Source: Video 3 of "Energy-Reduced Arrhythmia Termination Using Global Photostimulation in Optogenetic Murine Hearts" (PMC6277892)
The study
The authors light the whole surface of isolated, Langendorff-perfused hearts from α-MHC-ChR2 mice, which express the light-gated channel channelrhodopsin-2 in cardiac tissue. They vary pulse length and intensity and test the effect on heart rhythm.

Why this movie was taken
It shows wave patterns on the ventricles around one blue light pulse (about 470 nm, three LEDs around the heart, 0.25 mW mm-2) given during an induced ventricular arrhythmia (low potassium, pinacidil, rapid electrical pacing). Pulse length is unsure: text and supplement disagree on whether this movie is the 10 ms or the 1 s pulse. Optical mapping of the anterior wall with the voltage dye Di-4-ANBDQPQ; Blebbistatin reduces motion. Colours show the processed dye signal (electrical activity); no colour scale is given. A blue square in a lower corner marks light on. Single panel; camera 1 kHz; printed clock 0 to 1632 ms; scale bar 2 mm.

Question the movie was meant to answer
What do the electrical wave patterns on the heart surface look like before, during and after the light pulse?

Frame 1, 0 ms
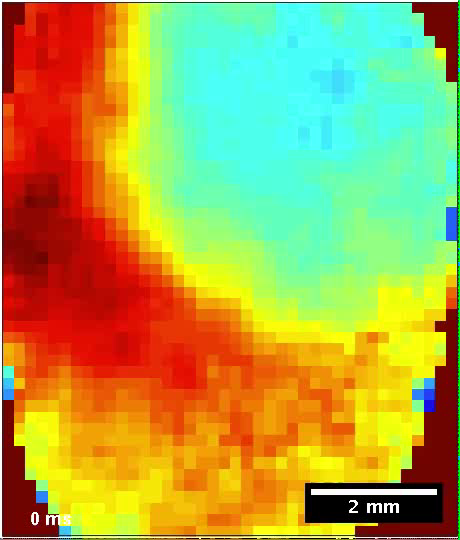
This is the anterior wall of an isolated, perfused mouse heart, a sheet of ventricular myocytes joined by gap junctions. Normally each beat sweeps through once: sodium channels depolarise a cell, current passes to its neighbours, and potassium currents repolarise the tissue, which stays refractory until it recovers. Here pinacidil opens K-ATP channels and shortens the action potential, so tissue recovers early enough for waves induced by rapid pacing to re-enter it. Blebbistatin uncouples contraction, so the dye signal mainly reports membrane voltage. The myocytes also carry ChR2, a cation channel that depolarises them under blue light. The test is what happens to the waves when light depolarises the whole surface at once, though blue light probably reaches only the outer layers of the wall.

The light is still off, and the ventricle is not electrically uniform. A large region toward the presumed base sits at one signal level, a band along one flank sits near the opposite extreme, and the tissue toward the narrowing apex is intermediate. If the flank is the depolarised part, which the missing scale leaves unconfirmed, its steep border, under about 1 mm wide, is probably a wavefront facing recovered muscle, and the gentler apical gradient a repolarising tail. One frame cannot show direction or re-entry.

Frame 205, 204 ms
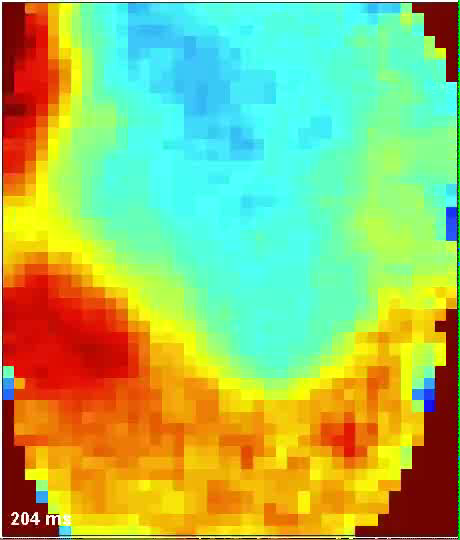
The ventricle is in a sustained re-entrant tachycardia: one wave of excitation keeps circling the anterior wall and re-entering muscle that has just recovered, with no light yet. From the first flank the wavefront sweeps across the basal and middle wall, reaches the opposite flank near 20 ms, runs down it to the apex by about 33 ms, and climbs the first flank again from its apical end at 39 to 48 ms. Four such turns follow one another about every 52 ms, roughly 1,150 per minute, always in the same direction. The steep leading border was therefore a wavefront.

Activation times increase continuously around one pivot, between the midwall and the lower opposite flank, so the circuit fits within this surface and a focus firing elsewhere is unlikely. Pinacidil-shortened action potentials probably allow it, because muscle has recovered by the time the front returns.

At 204 ms the flank band is split only because this view is a few milliseconds early in the turn: a second activated site at the basal edge of the flank is about to merge with the wave climbing from below.

The basal corner beside the opposite flank fires strongly at about 63 to 72 ms but is passed over in the other turns, a first hint that it is separate tissue.

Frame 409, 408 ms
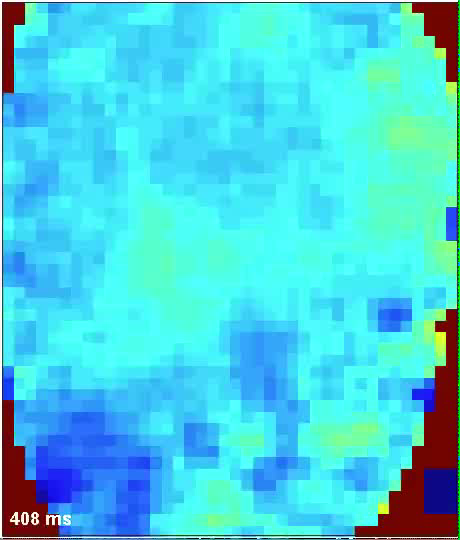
The light comes on at about 219 ms and is still on at 408 ms, which rules out a 10 ms pulse. The circuit changes at once, but the arrhythmia does not stop. The wave already under way reaches the opposite flank at 225 to 234 ms, weaker than before, and the apex and lower opposite flank no longer show strong activation. New waves still enter at the apical end of the first flank, at about 246, 297 and 360 ms. Each climbs that flank, merges with a second site at its basal edge, crosses the midwall and fades before or on the opposite flank. The cycle lengthens slightly, from about 52 to 54–57 ms, and no complete loop can now be followed.

Open ChR2 channels probably hold illuminated myocytes partly depolarised, so fewer sodium channels recover and the wave weakens; it may return by a route outside this view or deeper. In other mouse hearts, weak steady light slowed conduction and lengthened the rotation period (PMC7840178). Part of the weakening may be optical: the signal baseline drops when the light starts, opposite to depolarisation, and blue light is known to disturb this dye signal (PMC10729946).

The basal corner fires at about 240 and 366 ms, out of step with these waves. By 408 ms the wall has recovered from the third wave. Similar quiet gaps preceded the earlier waves, so termination is not shown.

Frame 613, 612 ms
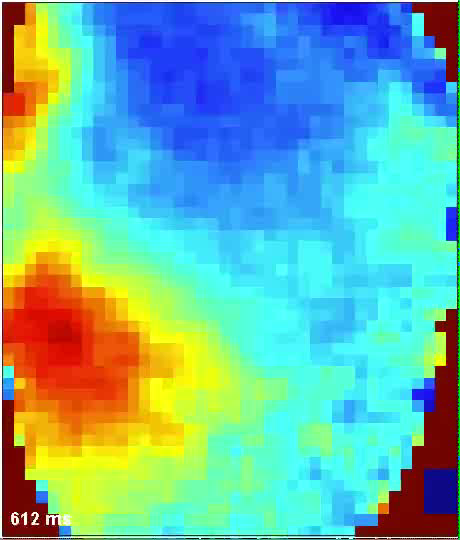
The arrhythmia survives the light as a repeating wave that uses only part of the visible wall, and its cycle is lengthening. Waves enter at the apical end of the first flank at about 414, 471, 531 and 603 ms, climb toward the base, merge with a second site at the basal edge, and sweep the midwall before fading. The broad flank activation near 438 ms and the small lower patches near 477 and 543 ms are phases of this same sweep. Successive activations of the flank are 54, 63 and 69 ms apart, against about 52 ms before light, so the rhythm has slowed.

The opposite flank takes little part: it rises faintly near 465 ms and is then almost flat. ChR2 current there may keep sodium channels inactivated, but the light also distorts the dye signal, so weak activation could be missed. Because each wave dies on the surface and another still arrives at the same place, the circuit probably closes around the unseen side or through deeper muscle, where less blue light penetrates.

The basal corner fires at about 510 ms, while the neighbouring wall is recovering, so it probably follows its own rhythm. At 612 ms the next wave is in mid-climb, with the lower flank and the basal edge active and about to join.

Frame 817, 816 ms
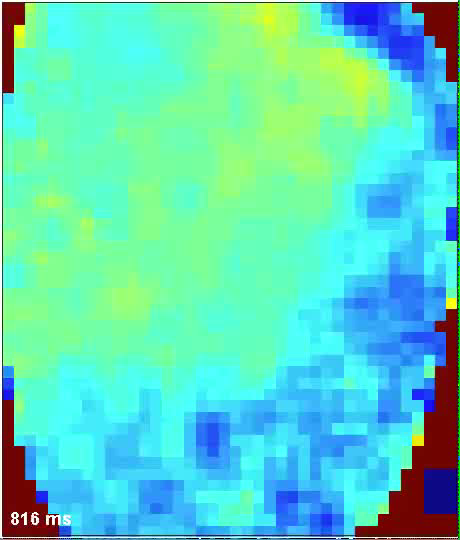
The arrhythmia persists under continuing light as repeated travelling waves along the same restricted path. The wave climbing the first flank at 612 ms sweeps the midwall and fades by about 633 ms. New waves then appear at the apical end of that flank near 663, 723 and 783 ms, and each repeats the course: up the flank, joined by a second site at the basal edge, then across the midwall toward the opposite flank. They come about 60 to 63 ms apart, slower than before light but slightly faster than the longest recent cycle, so the slowing is not progressive.

The flank's peak signal stays nearly the same from wave to wave, so its action potentials are not visibly failing there. The broad, flatter signal at 747 and 816 ms is a late phase of the sweep, when the first flank is already repolarising while the front is still crossing.

Each wave loses strength as it nears the opposite flank, which rises only faintly. Muscle there is probably less excitable, or simply less well reported under light. The return path remains out of sight. At 816 ms the current wave has pushed farther than the previous ones, and its front stands on the basal part of the opposite flank, beside the still-quiet corner. The corner last fired near 660 ms, again without matching the ventricular cycle.

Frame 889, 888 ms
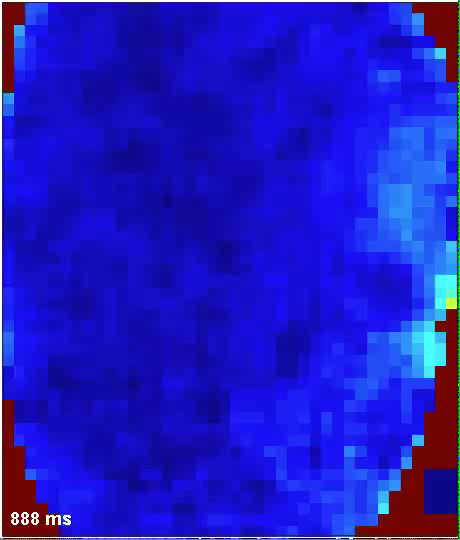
The last arrhythmic wave fades and no successor enters the wall. Its front spreads into the basal part of the opposite flank, growing fainter until about 828 ms, while the first flank and midwall repolarise behind it, falling steeply until about 852 ms and then slowly to a minimum by 888 ms. At the recent 60 ms spacing, a new wave should have appeared at the apical end of the first flank near 843 ms; it does not, so the cycle breaks for the first time in this movie.

The basal corner fires at about 825 to 831 ms, just after the front arrives beside it. The wave may have excited it, but the corner has been firing out of step with the ventricle, so coincidence is as likely. The signal around it and along the adjoining flank then fades without a new front crossing the wall.

The wave has probably run into muscle that light kept hard to excite, so it could not complete its hidden return path. It reached farther across the surface than the previous few waves, which could have left less recovered tissue ahead of it, but its action potentials on the first flank are not measurably longer. Something could still return from the unseen side or deeper muscle, so termination is not proven.

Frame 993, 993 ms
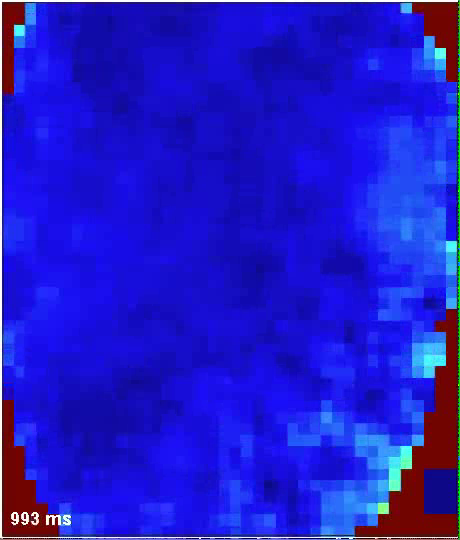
The main ventricular wall has stopped taking part in the arrhythmia while the light stays on. From the first flank to the midwall it stays low through 993 ms, about 200 ms after the last wave climbed that flank and more than three of the recent 60 ms cycles. Any slight rise there at 993 ms is too small to call a wave.

One local activation still occurs. The basal corner fires between 933 and 939 ms, about 108 ms after its previous activation, keeps a sharp edge against the resting ventricle, and largely fades by 975 ms. It invades little of the opposite flank and none of the midwall, although that muscle has had ample time to recover. The corner also fired out of step with the ventricle during the arrhythmia, so it is probably atrium overlapping this view and separated by the non-conducting atrioventricular boundary, rather than a ventricular wave blocked by ChR2 current.

The faint patches along the apical edge flicker without order and are probably noise. Re-entry seems to have ended on this surface. The whole heart is not in view, so hidden activity cannot be excluded.

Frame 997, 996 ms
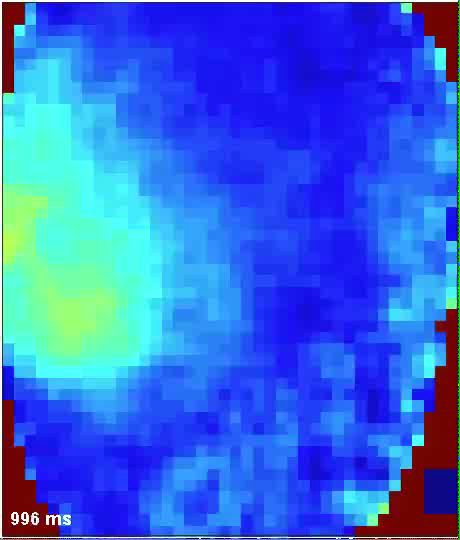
The main ventricular wall is excitable again while the light is still on. Within 3 ms, the flank that had been silent depolarises along most of its length, with a graded edge reaching toward the midwall; the slight rise at 993 ms may have been the foot of this activation. Such a fast upstroke suggests that many sodium channels remain available, so ChR2 current has not made this muscle inexcitable.

The signal peaks at the flank's edge and at a separate site within it, while the opposite flank and apical wall rise only slightly. So much muscle rising almost together suggests excitation arriving from depth or from the unseen side, rather than one wave crawling along the surface.

This could be a conducted beat through the Purkinje network, about 60 ms after possible atrial activity at the basal corner, or a returning arrhythmic wave. My conclusion that re-entry had ended here is therefore less secure; the wave's onward path and the next interval should help distinguish these.

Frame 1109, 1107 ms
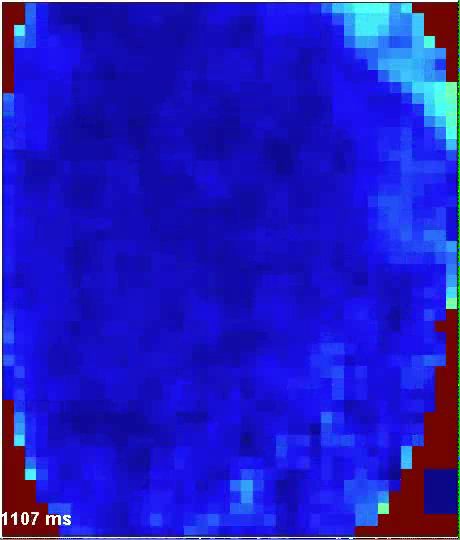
The ventricle now beats as a single unit, and the arrhythmia has probably given way to conducted beats while the light is still on. The activation that began on one flank crosses nearly the whole visible wall within about 6 to 9 ms, far faster than the roughly 52 ms one re-entrant turn took, apart from weak signal on the apical side of the opposite flank. Such speed suggests that many points are excited almost together from within the wall, as the Purkinje network would do. The muscle then repolarises broadly together and is near baseline by 1071 ms, with no wave re-entering it through 1107 ms.

The basal corner behaves as separate tissue: it stays low while the ventricle is depolarised, then activates strongly at about 1086 to 1089 ms behind a sharp border while the wall is quiet. Being active alone, and never spreading into excitable ventricle beside it, it is probably atrium behind the insulating atrioventricular boundary.

The corner's activations are about 150 ms apart, and the first preceded the ventricular beat by about 60 ms, consistent with atrioventricular conduction. If so, another broad ventricular beat should begin near 1150 ms; one beat cannot yet establish the rhythm.

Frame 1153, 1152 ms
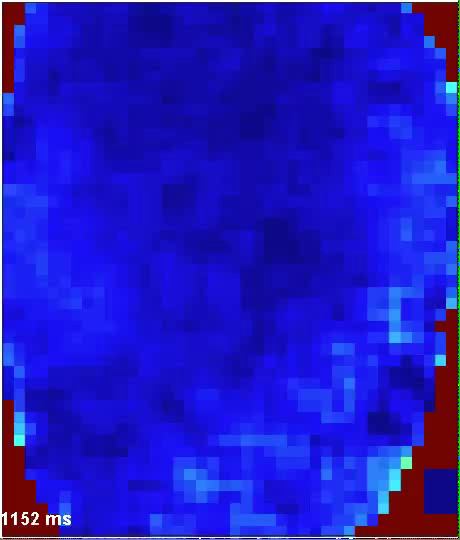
The ventricle stays at rest through a full diastolic pause, with no re-entrant wave on this surface, and then probably begins its next beat about when predicted. From about 1071 to 1146 ms the main wall stays low. By 1152 ms the flank that led the last beat rises slightly but coherently along its middle, much like the faint foot at 993 ms, about 159 ms earlier. The rise is still small, so a full upstroke must confirm it.

The basal corner meanwhile repolarises by about 1137 ms, its signal shrinking toward the outer edge without invading the wall, which supports its being atrium. Its activation precedes the ventricular rise by roughly 65 ms. That is somewhat long for an isolated mouse heart, where the PR interval averages about 47 ms (PMC10663365), but the node may be slowed after the arrhythmia or under these conditions.

The light is still on, yet the resting wall shows no extra firing, so any remaining ChR2 current is probably too weak to trigger beats by itself. The apical edge patches still flicker like noise.

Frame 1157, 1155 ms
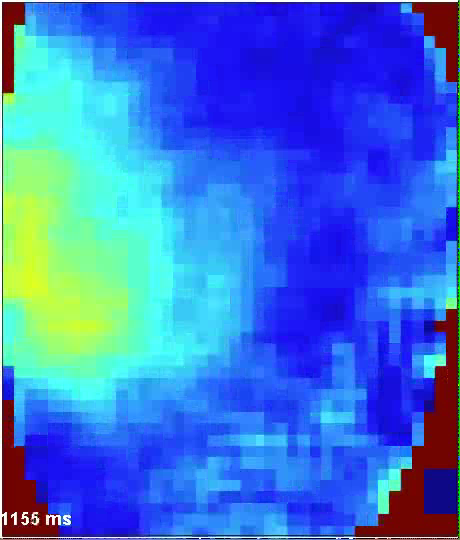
The ventricle fires its second broad beat on schedule, confirming that the faint rise at 1152 ms was the foot of an activation. Within 3 ms, the leading flank depolarises along most of its length, most strongly at its edge and at a site slightly inward and toward the apex. A weaker rise reaches the midwall, while the basal midwall and opposite flank remain near rest.

This nearly repeats the activation at 996 ms, 159 ms earlier, in both starting region and early shape. The muscle is probably being excited through a fixed route, such as Purkinje fibres reaching the surface from within the wall, which would explain why so much tissue rises almost together. The repeat, again after presumed atrial activation, strengthens the case for conducted rhythm, at about 380 beats per minute if sustained. A regular ventricular focus or hidden circuit could still mimic it.

The light is still on, so the fast upstroke again shows that this muscle remains excitable during illumination.

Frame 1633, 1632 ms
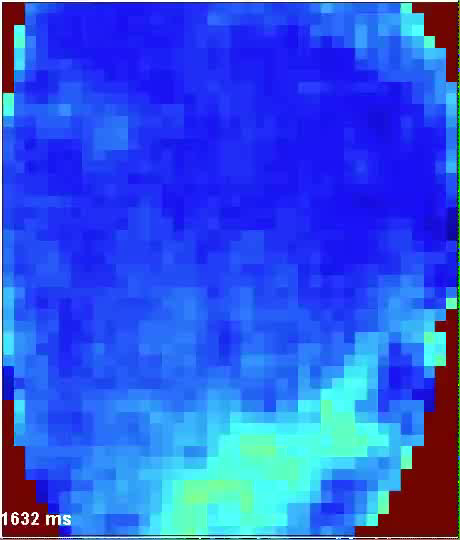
The ventricle keeps its slow, broad rhythm through the end of the light and beyond. The 1155 ms beat spreads over most of the wall within about 9 ms and recovers. The light goes off near 1287 ms, about 1.07 s after it came on, so this is the 1 s pulse. Two more beats follow, at about 1308 and 1554 ms, again starting on the first flank and sweeping the wall within about 9 ms, with full repolarisation and no re-entry between them.

The basal corner fires before both, at about 1254 and 1460 ms, so the beat soon after light-off was already due. The delay from corner to ventricle grows from about 50 to 93 ms, and the last interval is 246 ms. Conducted rhythm remains the best reading, now at about 240 per minute, with a slowing pacemaker and node as probable causes.

As the light ends, the resting wall's signal steps up within about 6 ms without starting a wave. Closing ChR2 channels should lower it, so this is probably light disturbing the dye signal. With light off, the opposite flank and apex show much larger upstrokes: their weakness under light was partly optical, partly ChR2, or both.

By 1632 ms the wall has recovered from the last beat. The raised apical band is not a new wave: it appears when the light goes off and persists between beats, so it is a fixed signal offset.

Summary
Ventricular myocytes pass depolarisation through gap junctions, then repolarise and stay briefly refractory. Pinacidil shortens that period, so a wave can re-enter recovered muscle. From 0 to 216 ms, in the dark, one wave circles the anterior wall about every 52 ms: first flank, basal and middle wall, opposite flank, apex, first flank. The light is on from about 219 to 1287 ms. The visible loop breaks at once, but the arrhythmia continues: ten waves enter at the apical end of the first flank, climb it, cross the midwall and fade toward the opposite flank, 54 to 69 ms apart. The last begins near 783 ms; the next, due near 843 ms, never comes. After about 200 ms of rest, broad beats follow at 996, 1155, 1308 and 1554 ms, each preceded by activity in a presumed atrial corner. ChR2 current probably reduced excitability and prolonged refractoriness until re-entry failed, but the movie shows no ion-channel state.

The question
The movie answers largely. Before light, a single rotating wave. During light, partial, slower sweeps along one flank and the midwall, then failure near 843 ms, about 620 ms into the pulse, then broad conducted-type beats while the light is still on. After light, two more such beats and no re-entry up to 1632 ms. The light lasts about 1.07 s, so this is the 1 s version. In the companion movie of a roughly 10 ms pulse, most of the wall activates almost together just after the pulse, one more wave follows, and the wall then rests, a much faster ending. One surface cannot confirm whole-heart termination, and without an unlit control, spontaneous termination remains possible.

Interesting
First, the arrhythmia outlives the loss of its visible loop by about ten cycles, and the wall then fires rapid broad beats under the same light. Complete block of the surface is therefore not needed; a shift of the circuit toward the edge or depth of the wall, with slowed recovery, fits better. In mouse ventricle and models, weak light slows conduction and rotation (PMC7840178), and a light-expanded core can push the wave to a boundary (PMC10729946). That this happened here is a guess. Mapping all sides of the heart, with test stimuli timed through the pulse, would test it.

Second, the basal corner fires about every 110 to 180 ms, out of step with ventricular waves 52 to 69 ms apart, then precedes each later beat by about 50 to 93 ms. It is probably atrium, dissociated during ventricular tachycardia and then driving the ventricle; I am fairly sure. Atrial electrograms, an ECG and atrioventricular block would test this.

Third, the signal baseline drops at light onset and the resting wall steps up at light-off, opposite to what ChR2 should do to voltage. Part of the low signal under light, and of the opposite flank's weakness, is probably optical crosstalk, known for this dye and blue light (PMC10729946). Simultaneous microelectrodes, or the same light on hearts without ChR2, would separate optical from electrical effects.

